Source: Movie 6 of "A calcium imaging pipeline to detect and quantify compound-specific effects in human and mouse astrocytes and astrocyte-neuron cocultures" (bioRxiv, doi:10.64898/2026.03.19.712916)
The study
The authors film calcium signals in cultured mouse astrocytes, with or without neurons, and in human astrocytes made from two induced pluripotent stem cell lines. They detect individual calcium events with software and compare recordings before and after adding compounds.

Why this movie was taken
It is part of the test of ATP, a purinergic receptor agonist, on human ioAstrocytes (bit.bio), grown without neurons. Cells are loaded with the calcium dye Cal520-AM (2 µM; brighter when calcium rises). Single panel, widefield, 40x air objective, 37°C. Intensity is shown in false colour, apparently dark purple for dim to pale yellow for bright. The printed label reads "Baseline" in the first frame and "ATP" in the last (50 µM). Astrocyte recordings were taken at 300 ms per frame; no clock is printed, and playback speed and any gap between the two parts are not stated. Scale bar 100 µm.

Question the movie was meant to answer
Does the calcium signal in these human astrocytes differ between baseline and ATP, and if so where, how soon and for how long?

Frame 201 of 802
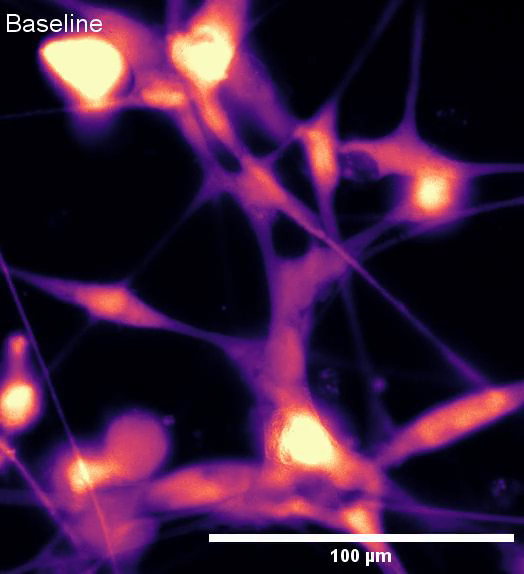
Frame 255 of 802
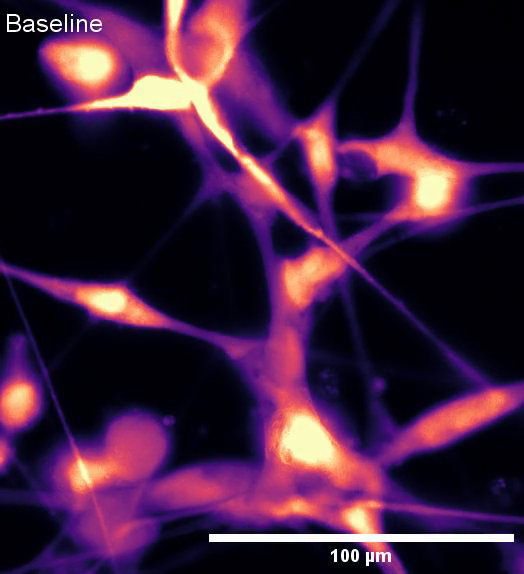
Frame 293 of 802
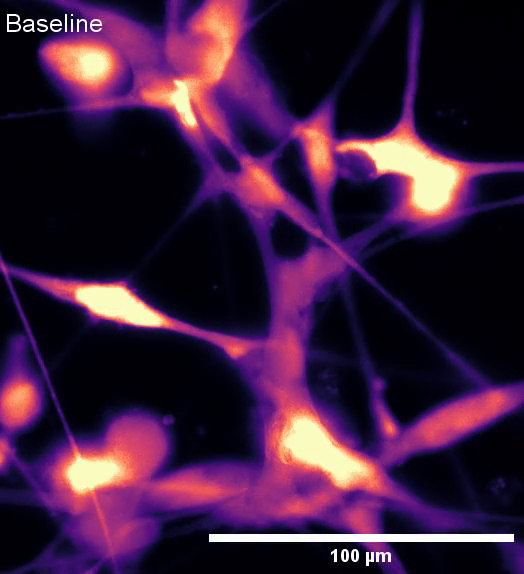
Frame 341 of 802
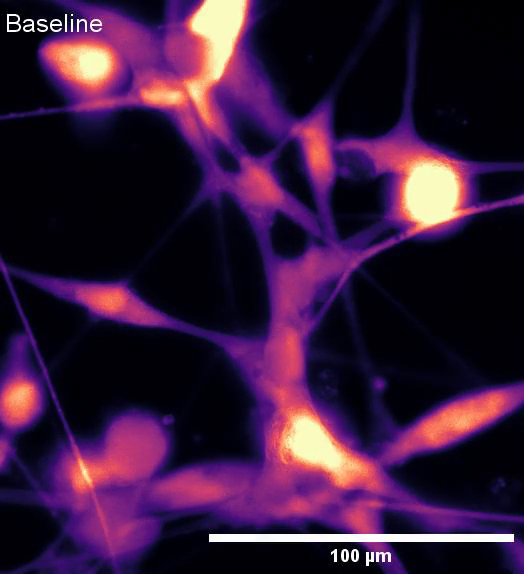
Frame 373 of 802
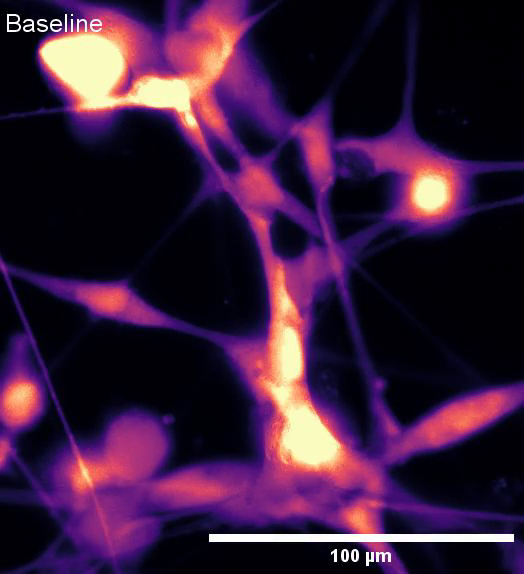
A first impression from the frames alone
A recurrent calcium hotspot sits at a contact-like process tip, which later responds early at the shared rise. In the close-ups a small bright spot appears below the rounded body at 161 and again at 229 in nearly the same place, and is absent in the neighbouring sampled frames. When the rounded body swings away at 435, it exposes a blunt process end at about that spot. At 443 that tip and the flat body below the crossing are bright with a dimmer stretch between, while the rounded and branched cells are still low. At 252-255 the same process and flat body brighten while the branched cell begins its climb. This tip could be a specialised contact with local stores or channels and perhaps a trigger site (inference). Its early rise at 443 might also be a mechanical response to the rounded cell being pulled off it, adding to or preceding ATP.

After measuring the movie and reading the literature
A fixed calcium flash site at a process tip
In one human astrocyte culture, a spot about 1.5 micrometres wide at the end of one cell process flashed with calcium twice at the same place before any drug; one of the two flashes came just before a larger rise in that process and then a neighbouring cell body, but the process had already begun to brighten before both flashes, so the spot is not shown to start anything.

The spot is real; the roles proposed for it are not shown.

First, what went against them. The test a trigger needs is that the spot rises before its process. It fails: before flash 2, process segments 3-20 um away were already up 3.2-4.6 SD at frame 223, while the spot rose at 227-229; before flash 1 at 161 the process had been ramping from 149. Only 1 of 2 clear flashes preceded the one large process event, and random timing gives that 6% of the time. The spot-process correlation of 0.47 drops to 0.19 without one flash. At the ATP rise the tip is one of an early group: 0.95 risen at 443, against 0.99 at an undisturbed spindle tip and 1.00 in the upper cluster, though several other processes are later. The dim stretch between tip and flat body is dim at plateau too. The branched cell was climbing long before 252. Pulling the rounded cell 10 um away gave no rise at the tip up to 441. Vehicle flow, the skipped frames and contact staining could not be tested.

What is seen: two clear flashes, at 161-163 and 227-235, and a weak one at 111, at one place within 0.14 um, matching the blunt end uncovered at 435. Debris elsewhere wanders. In the single large event the process near the tip is half-risen at 238, 20 um back at 241, and the flat body at 249.5, so the order is tip region, process, flat body, once. One cell is inferred, because a crossing process hides part of the path.

The best reading is a local calcium microdomain at a fixed site in or against the end of one process, flashing while that process is mildly raised. More likely it reports the process state than causes it. Source of calcium, and whether the site is a cell contact, are untested.

It was confirmed in 0 of 2 other movies searched, both of other cells; no second ioAstrocyte movie exists. The paper counts microdomain-sized events in bulk and shows this field in Fig. 8J without either flash; Figs 1, 7, 8 and 9 and the searched text and supplement do not describe the site. Fixed puff sites are known in HEK293 cells with this dye (PMC5702060), and process-to-soma spread in mouse astrocytes (PMC11089000). What is new is only this instance. The raw 300 ms frames of the 32 ioAstrocyte baselines in Fig. 7 would show whether such flashes lead or follow process rises.

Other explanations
1. Readout, not trigger: the favoured reading of the causal link, about 70%. The process rises before both flashes; a store-rich or thicker bead would then flash with it.
2. Coincidence of flash 2 with the large event: about 10%. Chance 6-9% for 2-3 flashes.
3. Flash lies in the rounded cell or the thin neighbouring process: 12%. Widefield light overlaps. Against: the rounded cell is blurred and moved away while the blunt end stayed at the flash position.
4. Drifting debris: 3%. True debris wanders by many pixels; flash centres agree to 0.4 px.
5. Camera or compression glitch: 2%. Two to five sampled frames, spot-like profile, same site.
6. Specialised contact (connexin, Piezo1): untested; about 8% as cause. Apposition is seen only in projection, and the rounded and branched cells show no time-locked step at either flash.
7. Mechanical pull at 435 causes the 443 rise: 4%. Tip flat to 441, then rises with a remote undisturbed tip (0.95 versus 0.99). Common flow over the field is not excluded.

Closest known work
Nearest opened: PMC5702060: calcium puffs recur at immobile sites in Cal520-loaded HEK293 cells. Same: small, brief, fixed-site events, same dye. Differs: TIRF, agonist or caged IP3, many sites, identity proven.

PMC11089000 (opened in passages): in mouse hippocampus in vivo, astrocyte signals spread from distal processes to soma over seconds, and some fail. Same: process-before-body order, once here. Differs: many cells, in vivo, noradrenaline-gated, no single fixed spark.

Abstracts only: PMC4632942 (spot-like spontaneous microdomains), PMC7721441 (spontaneous Drosophila astrocyte microdomains near trachea); PMC7253181 (puffs during the rising phase of global signals, bearing on readout versus trigger); PMC13186902 (stretch and Piezo1 in human iPSC astrocytes).

Left as new: only the instance, one fixed tip site in one neuron-free human ioAstrocyte field.

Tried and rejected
- Flash as the first event: rejected as shown; process up 3.2-4.6 SD at 223, spot at 227. My earlier onset estimate from a fixed start had made the bead look first.
- Flash-process correlation as general proof: weakened, 0.47 to 0.19 without one flash.
- Separate foci at 443: rejected.
- Tip as uniquely early at 443: rejected.
- Mechanical trigger: not supported.
- Field-wide flash count: 34 detector sites in baseline, mostly crowded bright-cell edges or drifting debris, so no true rate. This strict detector caught only flash 1 at the spot; flash 2 was missed and was found by the looser detector and the direct trace.
- After ATP: excess at most 9.1 at 461 on a falling clipped signal; rounded-cell glow masks the site.
- Bumps at 331 and 355-357: saturated edge of the rounded cell, not counted.
- Movies 5 and 2 candidates: texture, compression or larger waves.

